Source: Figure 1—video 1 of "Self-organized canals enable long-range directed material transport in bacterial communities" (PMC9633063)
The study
The authors grow Pseudomonas aeruginosa PA14 colonies on soft agar plates (M9DCAA medium) and use microscopy, mutants and modelling to study whether and how material is moved within a colony.

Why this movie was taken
It is part of the first description of colony structure. The strain is PA14 flgK::Tn5 ΔpilA, which has neither flagellar motility nor type IV pilus motility, so cells cannot propel themselves by either means. By naked eye, its colonies show long valleys of low cell density running from centre to edge; this field was taken at one of them. Single panel, phase-contrast, greyscale, no fluorescent marker; contrast between the valley and its surroundings is low in still images. The movie is stated to play in real time; the frame interval is not given and no clock is printed. Scale bar 100 µm.

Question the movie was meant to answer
In a colony of cells without flagellar or pilus motility, is there any movement of material in and beside the valley, and if so, where, in what direction and how steadily?

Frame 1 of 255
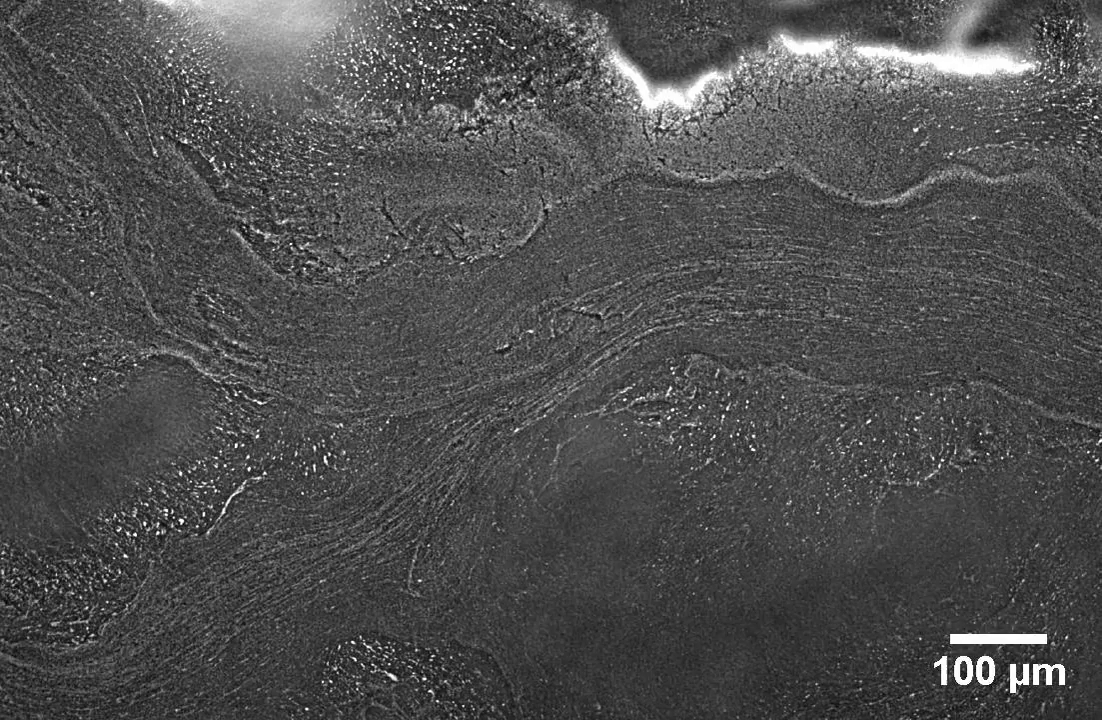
This is a living colony of *Pseudomonas aeruginosa*, rod-shaped cells a few micrometres long packed with water and secreted material on soft agar. Wild-type cells swim or swarm with a flagellum and twitch with type IV pili, but these mutants lack both, so any transport must come from outside the individual cell: pushing by growing neighbours, osmotic uptake of water from the agar, or surface-tension differences created by secreted surfactant. *P. aeruginosa* is known to make such surfactants, the rhamnolipids, though nothing here reports them. The movie tests whether cells in and beside the valley move, and whether they move together.

At this moment the colony is already divided into distinct domains. A band roughly 200 µm wide, presumably the valley, holds fine streaks running parallel to its length, curving with it and continuing into arms at one end. Sharp, wavy borders separate it from grainy, speckled material without that shared alignment, suggesting denser or more static cells. The streaks could be cells and matrix drawn out by shear, or blur from cells travelling during the exposure; both would fit flow along the band. Aligned but stationary material would look similar, so a single frame establishes neither movement nor direction.

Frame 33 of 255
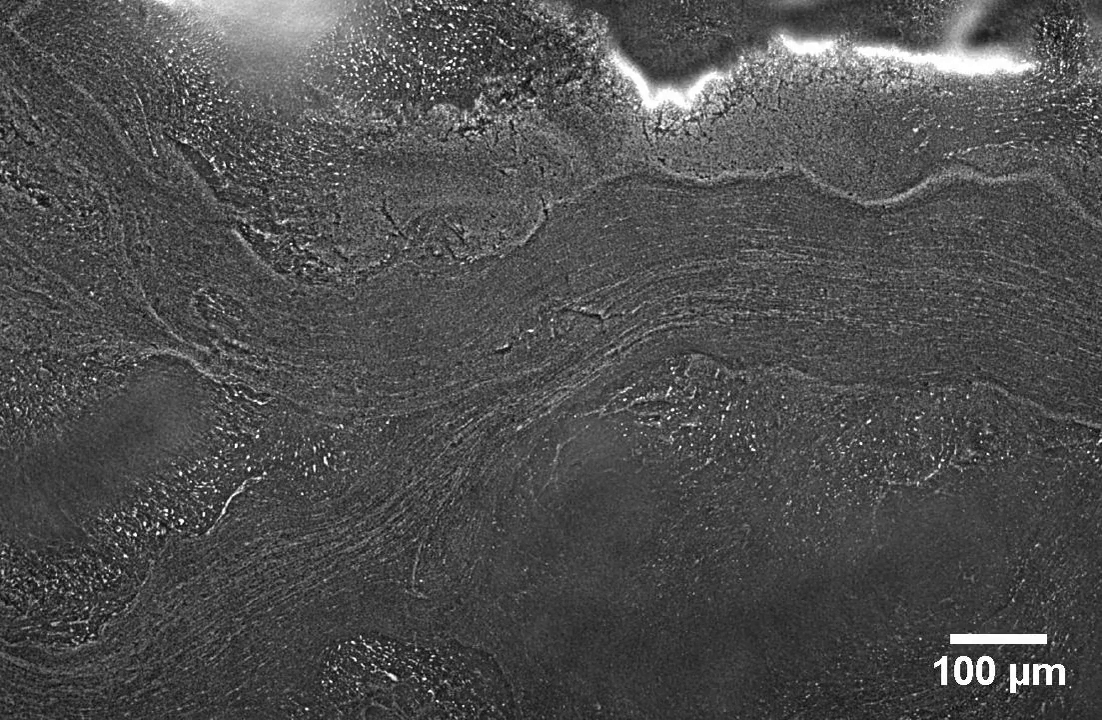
The valley carries cells along a fixed channel, and both arms feed it. From one frame to the next, fine streaks in each arm advance toward the fork, merge there and leave together down the main channel, away from the fork. Speckles in the neighbouring banks stay in place, which rules out drift of the whole field and argues against streaks of aligned but stationary material. A small clump where the streams converge also stays put, so it is probably anchored to the floor or lies at a different depth.

Streaks in the main channel move about 0.3 µm per frame, and those in the lower arm about 0.2 µm. Over this interval a cell in the main channel therefore travels about 9 µm, several body lengths, without flagella or pili. Because the movie plays in real time, this probably takes only a second or so. Division and pushing by neighbours, which act over many minutes, would hardly displace cells in that time. Bulk fluid flow carrying passive cells is likelier, perhaps driven by surfactant gradients or osmotic pressure, though the driving force is not visible.

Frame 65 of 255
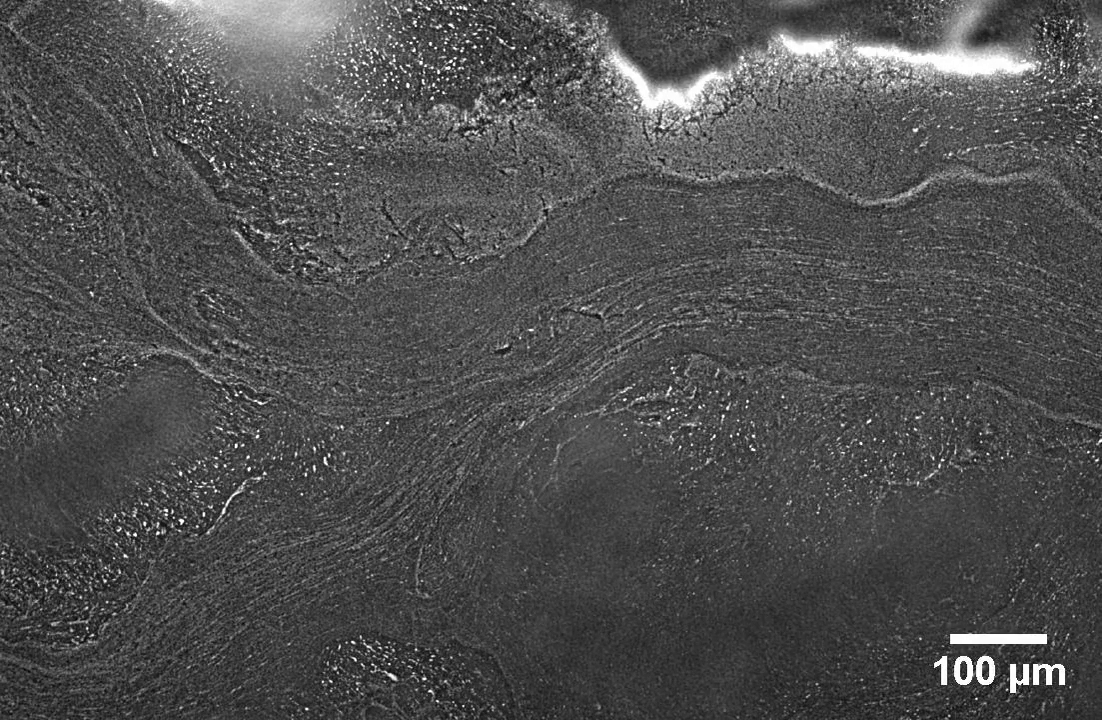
The stream keeps running along the same path, from the arms through the fork and down the main channel, without a visible pause. Cells in the main channel still advance about 0.3 µm per frame and those in the lower arm about 0.2 µm, while the neighbouring banks keep their individual speckles. Steady forcing, such as a sustained pressure or surface-tension gradient, would explain this better than brief bursts, though neither gradient is visible. At this scale viscosity should dominate, so passively carried cells would follow smooth, nearly unmixed streamlines.

Most of both borders hold their outline, so the stream is not measurably eroding its banks; dense cells and secreted matrix probably hold them together. The inside of the fork is the exception: a thin curved strand beside the lower arm drifts a few micrometres away from that arm, at about the slow speed of the fluid around it, so it looks like loose material being carried rather than a fixed wall. Within the stream, the small clump stays in place but its finer parts change slightly, perhaps because passing fluid tugs at it or cells catch on it.

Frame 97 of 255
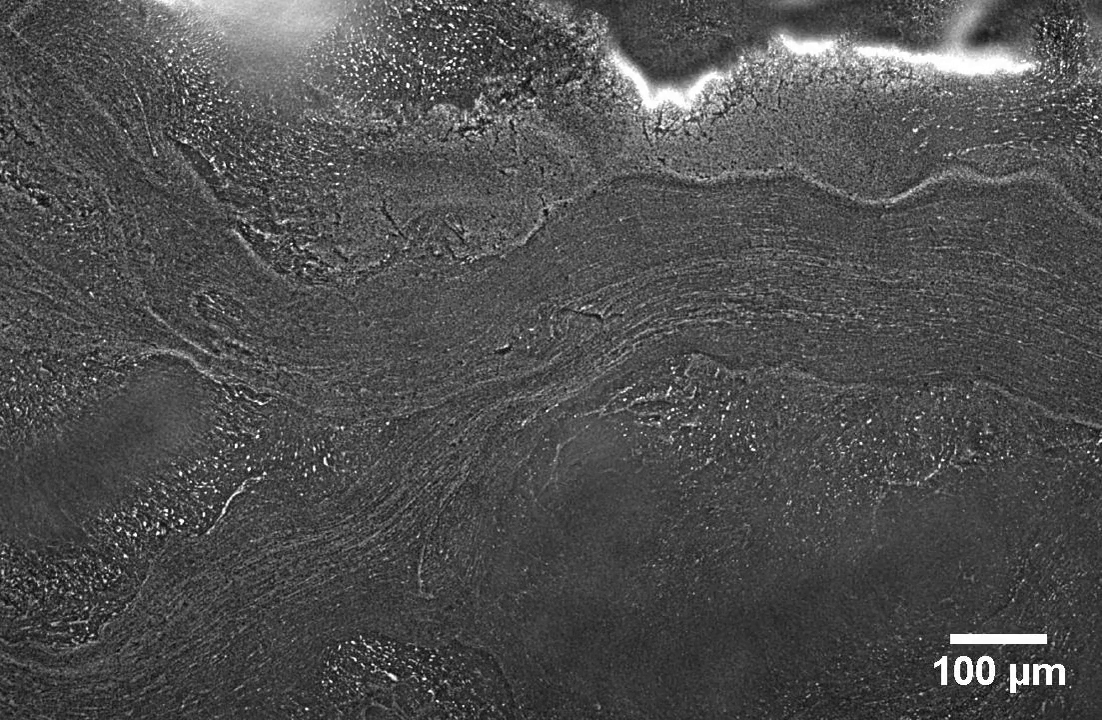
The stream continues without visible change in course or speed, so whatever drives it is holding steady over this interval too. Cell-rich lanes keep their places across the valley: the densest streaks stay in mid-channel and on the inside of the bend, while the strip beneath the upper border remains smoother. Cells within the lanes are continually replaced along nearly unmixed paths. Without flagella or pili, cells spread sideways only by Brownian motion, typically a micrometre or two in a few seconds, and by collisions in the sheared, crowded stream; both are evidently too weak here to blur lanes tens of micrometres apart. Some persistent streaks do not move at all and are probably material on the valley floor, seen through the passing cells.

Speed differs across the channel. Cells move fastest in mid-channel, at almost 0.4 µm per frame, and slow to about 0.1 µm per frame beside the lower border, as drag from that bank or a shallower fluid layer would produce. The smoother strip under the upper border still moves at about 0.25–0.3 µm per frame, so it is probably smoother because it holds fewer visible cells, not because it is stalled. The banks' speckles and the small clump remain in place, and fast transport stays confined to the valley and its arms.

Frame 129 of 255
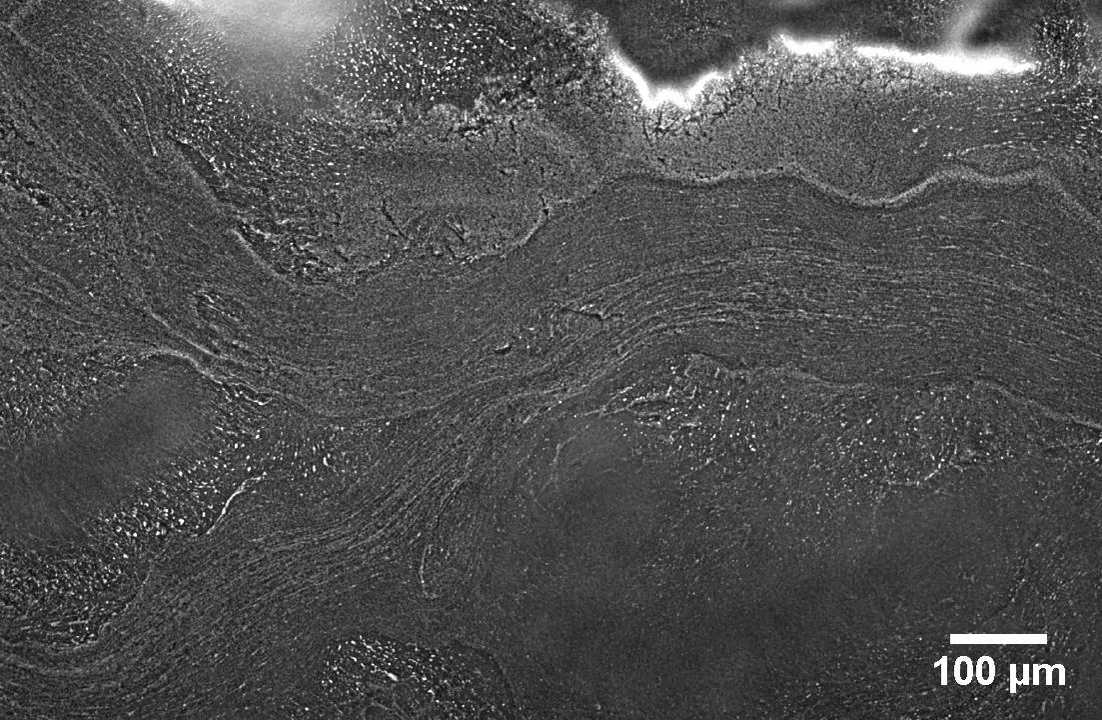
The stream shows no visible change in course, and cells in the main channel keep advancing about 0.3 µm per frame, so its driving force appears sustained rather than pulsed. The banks' speckles and the anchored clump stay put.

The transport is steady but not very fast. If playback is at ordinary video rate, 25–30 frames per second, cells in the main channel travel at about 7–9 µm per second and those in the lower arm at about 5–6 µm per second. That is a few body lengths per second, far beyond what growth could push in the same time, and it needs no motility from the cells. The absolute value depends on the frame interval, which is not given. It favours fluid carrying passive cells, without distinguishing osmotic from surfactant driving.

The inside of the fork is slowly reshaped meanwhile. The edge of the lower arm's stream shifts a few micrometres away from the inner bank, and a brighter seam of material becomes clearer where that arm bends into the main channel. Slow fluid between the seam and the bank still creeps toward the main channel.

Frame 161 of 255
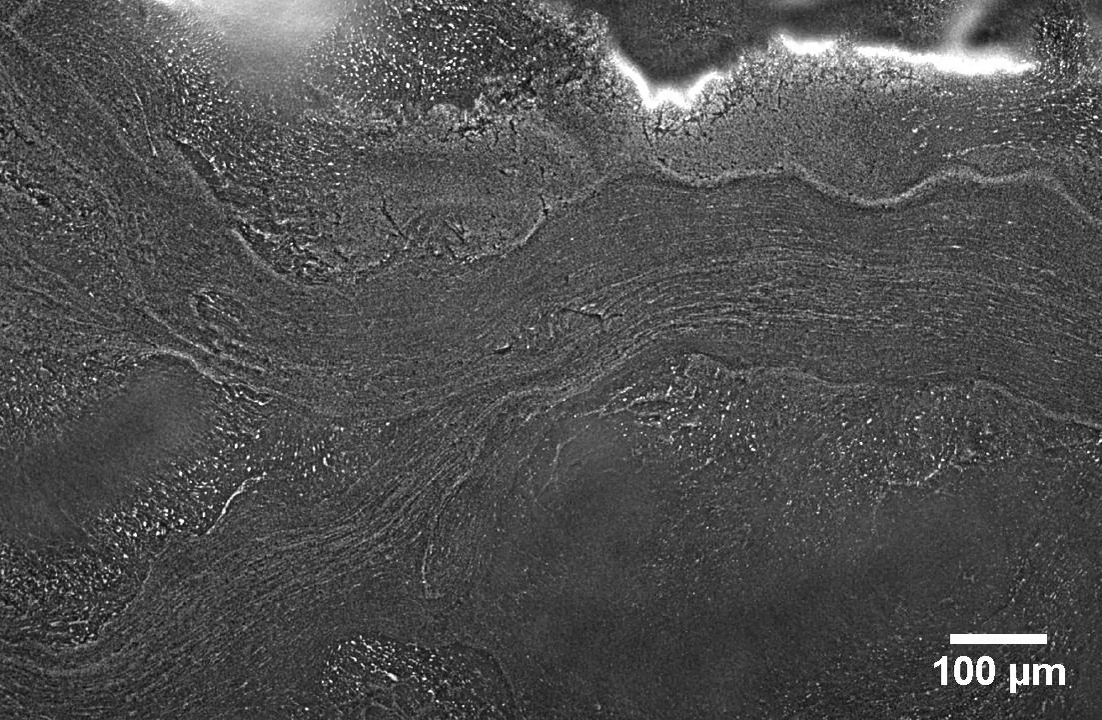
The stream continues on the same course, with both arms still delivering cells to the main channel at unchanged speeds. Something must keep moving this fluid: water drawn from the agar along the valley by secreted osmolytes could push it, or surfactant spreading along the surface could pull it, with replacement from elsewhere. Both have been proposed for spreading *P. aeruginosa* colonies (PMC10327653); neither source is visible here.

The banks' speckles and most of the borders stay fixed. Not everything in the valley travels, either: in the smoother strip below the upper border, a fleck holds its place throughout the interval while streaks move past it. It may be a cell or small aggregate stuck to the agar floor, with fluid passing over it. The anchored clump keeps its position while its thin edges vary slightly, consistent with flexible matrix tugged by flow. Such attachment could seed new obstacles, but none visibly diverts the main stream. At the inside of the fork, the seam along the lower arm's stream and the thin strand beside it continue to drift a few micrometres, so this edge is looser than the banks.

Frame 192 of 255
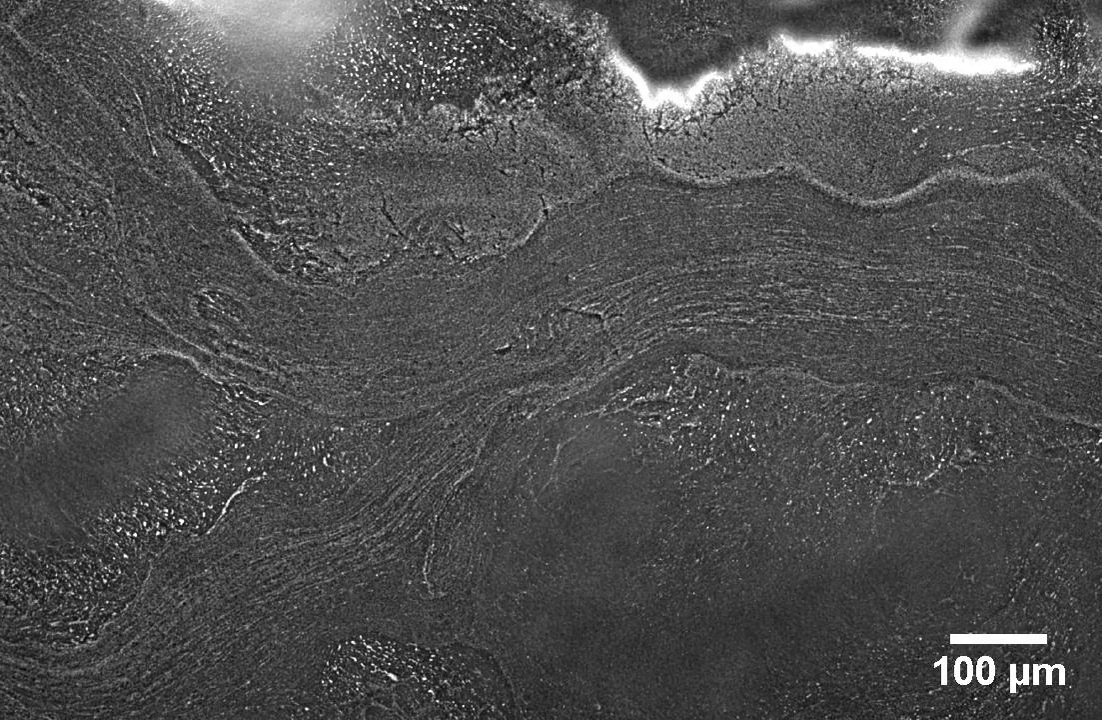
The stream shows no visible change in course or speed, and this steadiness says something about its drive. At this scale viscosity stops a flow almost at once when forcing stops, so inertia cannot carry the cells along. Because cells keep moving down both arms and on along the main channel, a force must be acting throughout, as a sustained surfactant or pressure gradient would provide. Cells without flagella or pili could be passively exported this way along the main channel, although their destination lies outside the field. Steady speed and constant width do not choose between the two drives, and the depth of the stream is not visible.

The fleck in the smoother strip stays in place, as do the anchored clump, the banks' speckles and most of the borders, so attached material withstands the drag. Beside the lower arm, the thin strand keeps drifting slowly away from that arm, as material that is only loosely held would do.

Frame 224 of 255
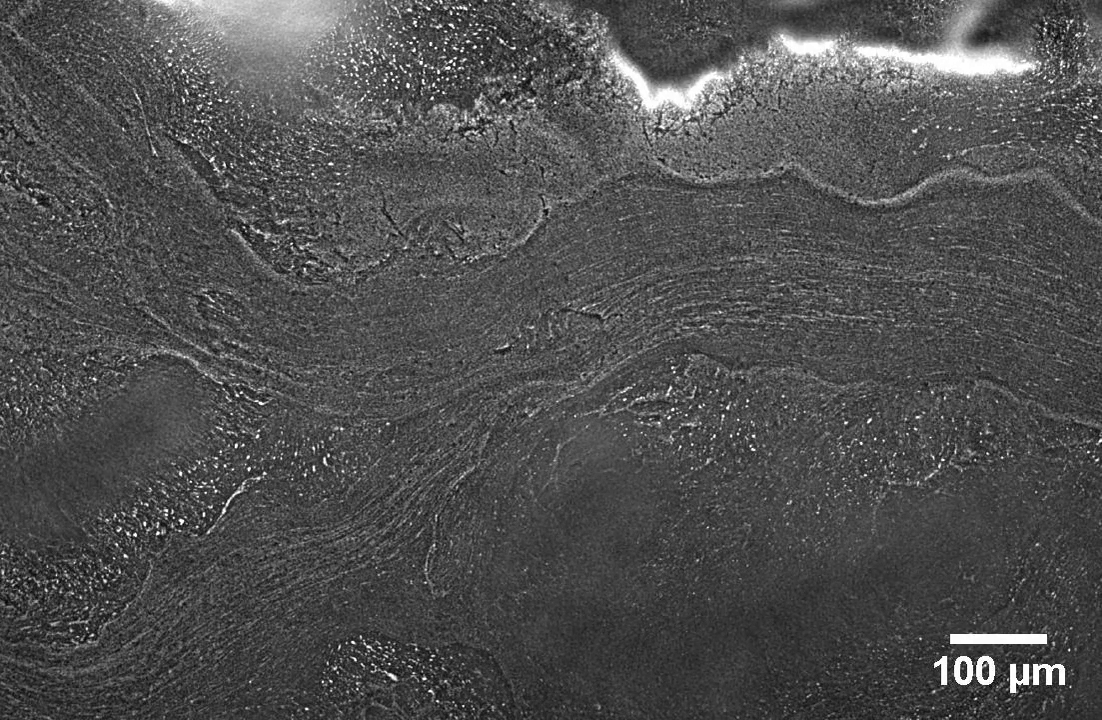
The valley keeps its flow pattern, with no visible pause or change of route and no change in the speed of its cells. Both arms still run into the fork and the main channel still carries the joined streams away, while the speckles in the banks and the anchored clump hold their places. Fast transport therefore remains confined and sustained.

The fork is a confluence, and the two inflows do not lose their identity there. Streaks from the upper arm stay on the outer side and those from the lower arm on the inner side as they enter the main channel, as expected for slow viscous flow with little sideways mixing. The seam at the inner edge of the lower arm's stream keeps creeping away from the inner bank, so the slow fringe between stream and bank widens slightly.

The banks probably resist the stream because matrix binds their cells. PA14 is known from other work to rely on the polysaccharide Pel and cannot make Psl (PMC3029257), but no matrix is labelled here, and dense packing or weaker drag at the margins could also explain their stability.

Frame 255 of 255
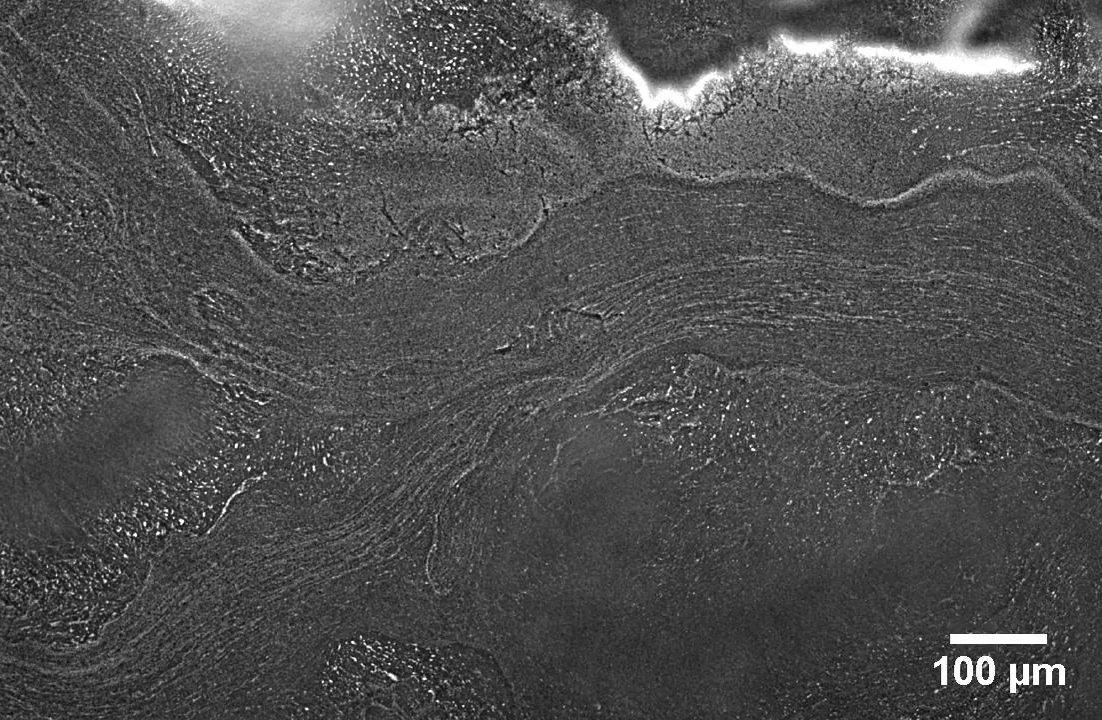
The stream runs to the end of the movie without visible pause or rerouting. Cells still move down both arms, join at the fork and travel on along the main channel at about 0.3 µm per frame, while speckles in the banks and the anchored clump stay put. Cells lacking flagella and pili are therefore most likely carried collectively by moving fluid, largely confined to the valley and its arms and steady in course, direction and speed. The strand and seam at the inside of the fork drift a little further, the only part of the edge that clearly gives way.

Such flow would matter for the colony: by Brownian motion alone, a non-motile cell would need hours to cross 100 µm, whereas at this pace the stream would carry it that far in about 350 frames, probably ten to fifteen seconds. It could move secreted products such as vesicles or signals equally well. A sustained surfactant gradient remains a plausible drive, and a mutant unable to make rhamnolipids would test it.

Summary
This colony moves cells that cannot propel themselves by carrying them in a fluid stream between nearly stationary banks. Streaks align along a roughly 200 µm wide valley and two arms, and frame-to-frame tracking shows both arms feeding the fork and the main channel carrying the joined streams away. Cells in the main channel advance about 0.3 µm per frame and those in the lower arm about 0.2 µm, so a main-channel cell travels about 70 µm during the movie. At 25–30 frames per second this would be 7–9 and 5–6 µm per second; the true frame interval is not given. Direction and speed hold from start to end. Growth cannot displace cells this far in seconds, so passive transport by a sustained pressure or surfactant gradient is the likeliest reading, but neither driver is visible.

Most borders and bank speckles hold their places. The inside of the fork is the exception: a thin curved strand beside the lower arm drifts about 13–25 µm away from that arm, depending on the point followed, and the edge of the lower arm's stream shifts about 20 µm away from the inner bank.

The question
Yes. Material moves within the valley and both arms, along the valley's axis: toward the fork in the arms, and away from it in the main channel. In short windows through the movie, the typical main-channel speed stays within about 10% of its average, with no pause or reversal. Cells are fastest in mid-channel, at almost 0.4 µm per frame, and slow to about 0.1 µm beside the lower border. Beside the valley, most bank material moves less than about 0.02 µm per frame, but some is not still: a small side stream joins the upper arm near the fork at about 0.15 µm per frame, slow fluid leaves the lower arm sideways into the pocket beside it at about 0.08 µm, and a separate patch below the main channel creeps at about 0.05 µm. Where the stream comes from and where it ends lie outside the field.

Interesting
1. The strand beside the lower arm drifts away from it at about the speed of the slow fluid around it and slows as the movie proceeds, while the edge of the lower arm's stream moves off the inner bank. The pair looks like loosely held matrix or cells carried by slow flow, which would leave a widening slow fringe. I am sure of the shift, unsure of its cause. Longer recordings with fluorescent cells, a matrix stain and depth sections would test this.

2. Some structures stay fixed inside the stream: a clump where the arms converge, an oval island in the upper arm and a fleck below the upper border, with cells streaming past. They are probably attached to the agar floor and could seed obstacles. I am confident that they stay; matrix staining and Pel-deficient mutants could test what holds them.

3. Cell-rich lanes persist beside a smoother strip under the upper border, yet that strip moves at about 0.25–0.3 µm per frame, so it is not a stagnant margin. Fast and slow streaks also share the same lanes, probably at different depths. I am confident of the speeds, not of the cause; tracer beads and confocal sections would separate depth from cell number.

